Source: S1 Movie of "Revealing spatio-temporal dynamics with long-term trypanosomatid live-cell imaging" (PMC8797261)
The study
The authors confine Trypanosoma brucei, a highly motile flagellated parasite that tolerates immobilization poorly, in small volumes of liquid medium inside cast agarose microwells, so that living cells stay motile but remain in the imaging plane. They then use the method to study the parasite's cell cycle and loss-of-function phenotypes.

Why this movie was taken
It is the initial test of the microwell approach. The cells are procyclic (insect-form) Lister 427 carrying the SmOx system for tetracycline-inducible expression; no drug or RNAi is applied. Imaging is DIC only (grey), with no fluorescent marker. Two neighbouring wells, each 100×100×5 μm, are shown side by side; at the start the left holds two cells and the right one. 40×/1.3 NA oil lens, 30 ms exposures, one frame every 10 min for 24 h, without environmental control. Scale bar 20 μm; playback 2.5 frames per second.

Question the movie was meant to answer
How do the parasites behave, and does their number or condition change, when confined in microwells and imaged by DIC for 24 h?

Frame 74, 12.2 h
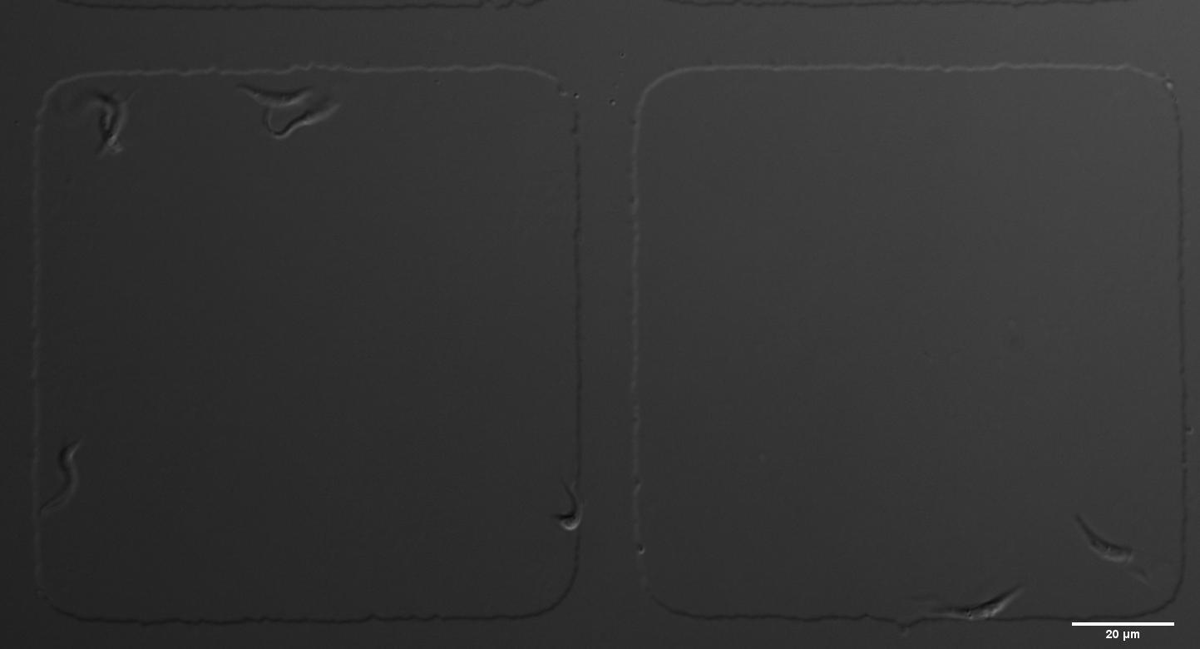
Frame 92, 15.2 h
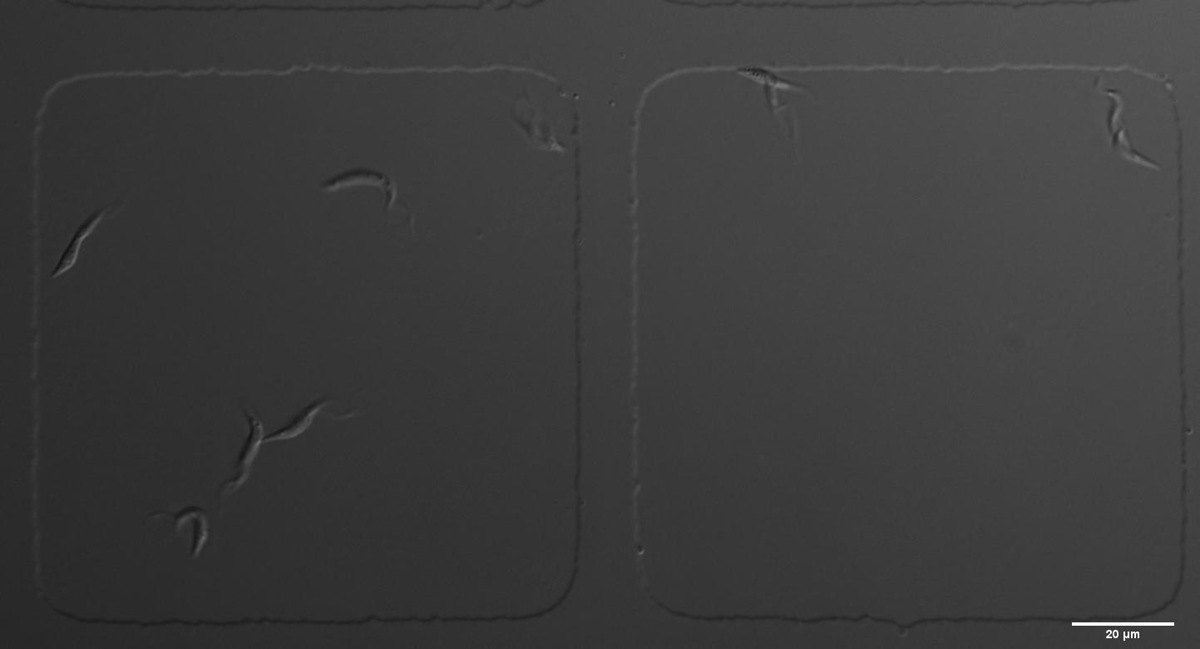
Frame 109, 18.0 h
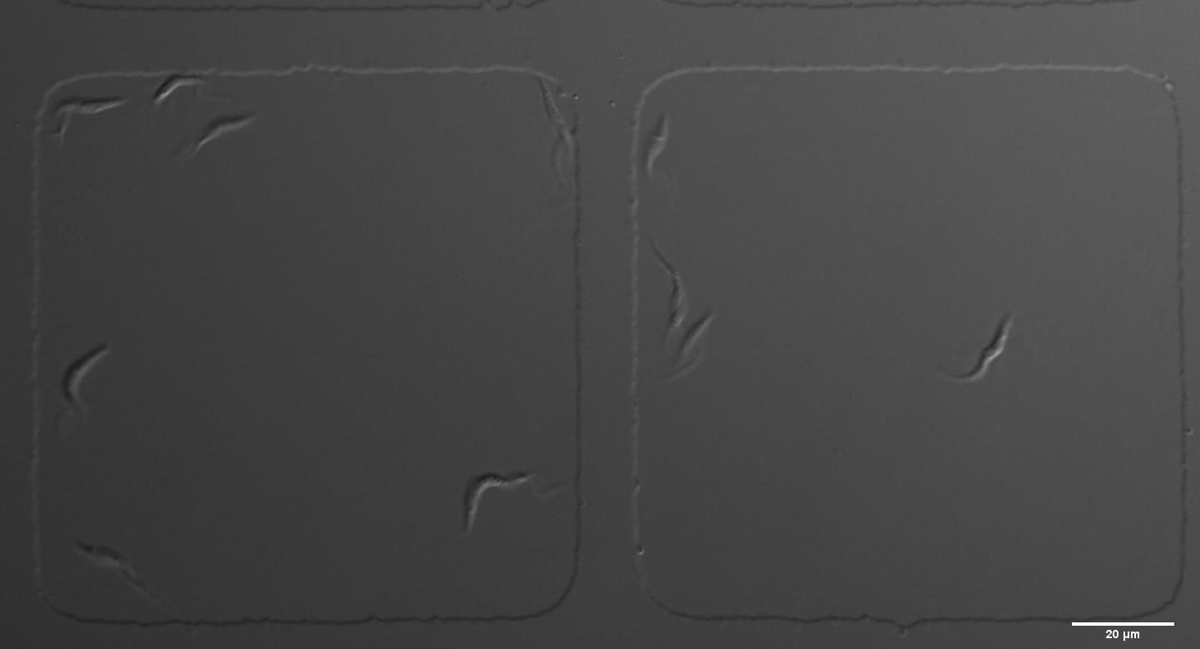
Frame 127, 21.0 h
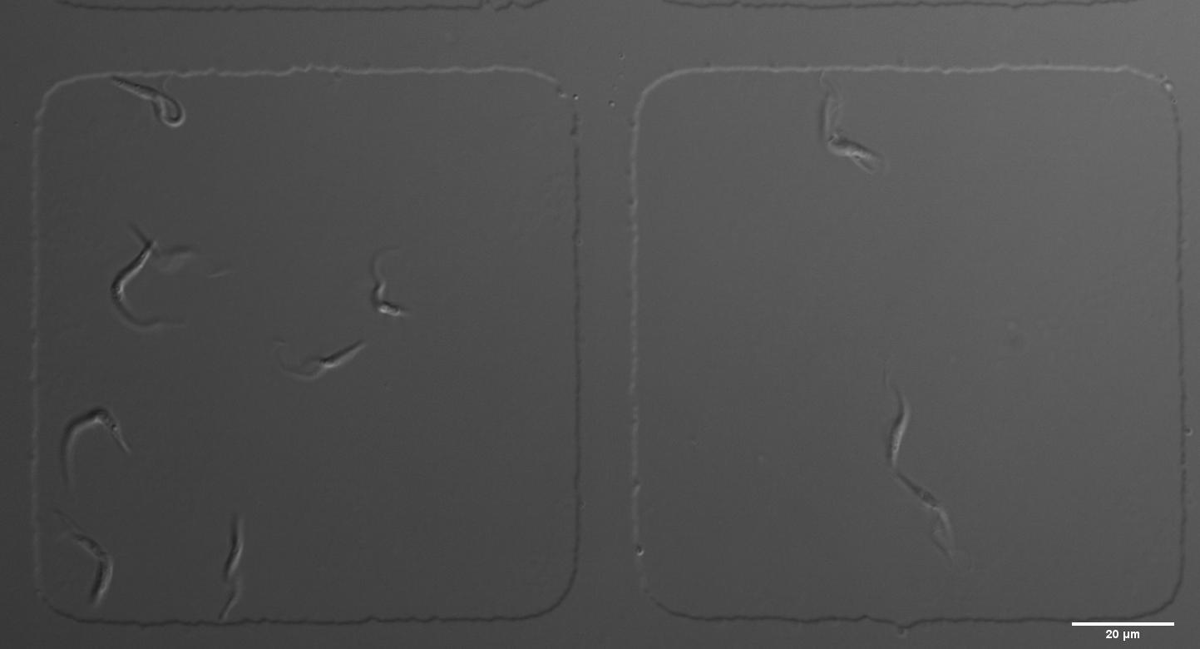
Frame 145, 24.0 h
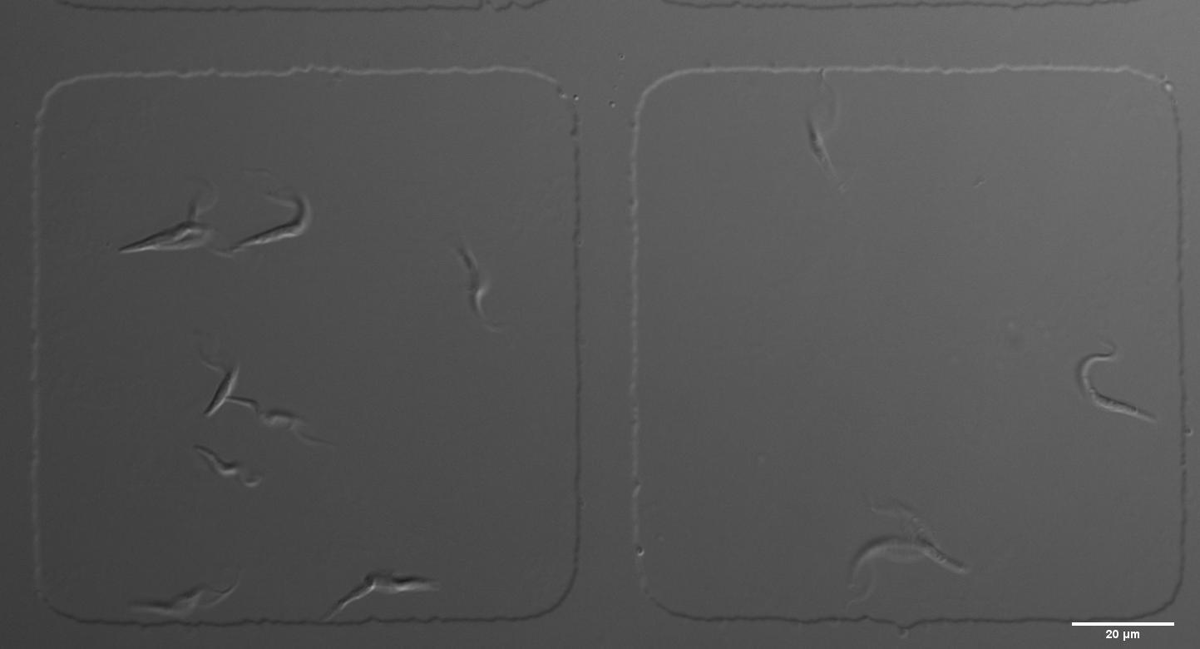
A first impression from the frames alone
A beating procyclic cell stays anchored by its flagellum tip for more than 3.5 h. Seen: from 20.3 h to the end, one cell's tip stays at the same wall spot (within about 1 µm at 20.3-21.0 h by the notes) while its body changes angle and blurs with beating. Its siblings keep crossing the well. Known: other trypanosomatids attach by a modified flagellum, and T. brucei attaches as an epimastigote in salivary glands; stable tip anchoring is not the expected behaviour of free-swimming cultured procyclics. Inference: the tip may adhere, perhaps through a local flagellar-membrane change, or may be wedged in the agarose edge. The hold outlasts earlier tethers of about 0.8-1.3 h and persists although beating should push the tip into or along the wall. A long-lived, possibly regulated hold is the most unusual single-cell behaviour here.

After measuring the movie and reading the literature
Swimming trypanosome held at wall by flagellum end
One normally free-swimming sleeping-sickness parasite in a tiny gel chamber was found with the end of its flagellum at the same spot of the wall in every readable picture for 3 h 40 min while its body kept changing posture, but the movie cannot say whether it stuck or was snagged.

Untested first: nothing in these data can separate sticking from snagging, and unbroken attachment between 10-minute frames is inferred. The firm claim concerns one cell.

Procyclic Trypanosoma brucei in culture swim almost without pause, and the microwells were built to let them. In the right well of S1 Movie, one of the four cells present at the end does not roam. From frame 123 (20.3 h) until the recording stops at 24.0 h its thin, presumably flagellar, end is at the same place on the far wall, while the body lies at differing angles and blurs with beating. Its siblings change position between frames.

This is not drift or chance. Wall drift is at most 0.4 px. A 2.4 µm window at the anchor is occupied in 22 of 22 informative frames (one more is masked by a sibling); the same test along that wall in the 50 preceding frames gives 1.5% occupancy and no visit longer than one frame. In 20 measurable frames the flagellum crosses just inside the wall with a standard deviation of 0.65 µm and a range of 2.2 µm. Against a strictly fixed tip, the very end by eye ranges over about 3.5 µm, so it may slide or be held just behind the tip; a test for a lever-like free end failed.

The left well offers only a possible second case: in frames 1-9 a cell has its thin end at the corresponding wall and is gone from frame 10, but measured positions scatter over 7.8 µm. Zero of five other movies shows a recognised case; that search is weak because debris and labels interfere and it missed the looser case.

No notch is visible beforehand and the flagellum is not seen beyond the wall line, which counts against deep burial; a sub-micron pocket, or a pinch between agarose and glass, would be invisible. Location at a wall, rarity and an elongated shape make mechanical holding the likeliest account, membrane stickiness the main rival, and a regulated plaque unlikely; flagellar length was not measured.

The paper passages read do not mention it, although the cell appears unremarked in Fig 1A at 1420 min. The nearest opened work is Leishmania adhesion by a shortened, plaque-bearing flagellum; a T. congolense paper says T. brucei stays in suspension, and trypanosomes stuck in tsetse membrane folds back out. What remains new is one hours-long hold of a cultured procyclic: a caution for microwell imaging, and a lead for high-speed filming.

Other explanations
1) Adhesion of the flagellar membrane to the wall without a specialised junction (about 25%). For: point-like pivot just inside the wall, no visible notch. Against: no membrane evidence; siblings visit the same wall and leave.
2) Tethering through a small sticky particle (about 8%). For: a compact mark about 1 µm wide appears with the cell. Against: the fixed pivot of a moving flagellum would give the same mark.
3) Regulated attachment plaque (about 5%). For: known in other kinetoplastids and in T. brucei salivary-gland epimastigotes (established knowledge). Against: cultured procyclic, no obvious shortening by eye; nothing in the movie tests it.
4) Chance visits by different cells, drift or repeated image (under 2%). Against: control windows 1.5%, single-frame visits; drift at most 0.4 px; pose differs in every frame.
5) Dead cell lodged (under 2%). Against: changing posture and motion blur to frame 145.

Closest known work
Nearest opened: PMC10195081 (passages), Leishmania haptomonad-like adhesion. Same: flagellum-mediated hold on an artificial surface for hours, filmed; 3 of 10 cells attempting it detached and swam off. Different: organism, flagellar shortening, attachment plaque.
PMC10919850 (opened at passages), T. congolense. Same: African trypanosome attaching to a culture surface. Different: it states that T. brucei always remains in suspension in culture or free in the blood (context mainly bloodstream forms).
PMC5570225 (opened at passages), tsetse stages. Same: cells stuck in narrow membrane folds. Different: they reverse and back out.
PMC11322530 (KIAPs) and PMC2813273 (social motility on agarose): openings seen in searches only.
LEFT AS NEW: one cultured procyclic T. brucei whose flagellar end stays at one wall point for 3 h 40 min, mechanism unknown. Seven searches plus a check found no such report; they cover titles and abstracts of open papers only.

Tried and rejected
Drift or repeated frames: rejected (at most 0.4 px; no two neighbouring frames identical). Chance visits: rejected by the wall-window control. Visible notch or debris beforehand: none seen, but a sub-micron pocket or a gap at the glass is not excluded. Flagellum beyond the wall: no clear residual. Lever-like distal stub: suggested by eye, came out against (rho 0.28, p 0.23). Left-well case as a second fixed anchor: not supported by its 7.8 µm scatter. Left-well wall visited repeatedly around frames 98-124: different poses and empty frames, not a tether. Long-run pixels at (71,336), (96,575), (552,640): taken as wall-edge marks or specks, or flicker.

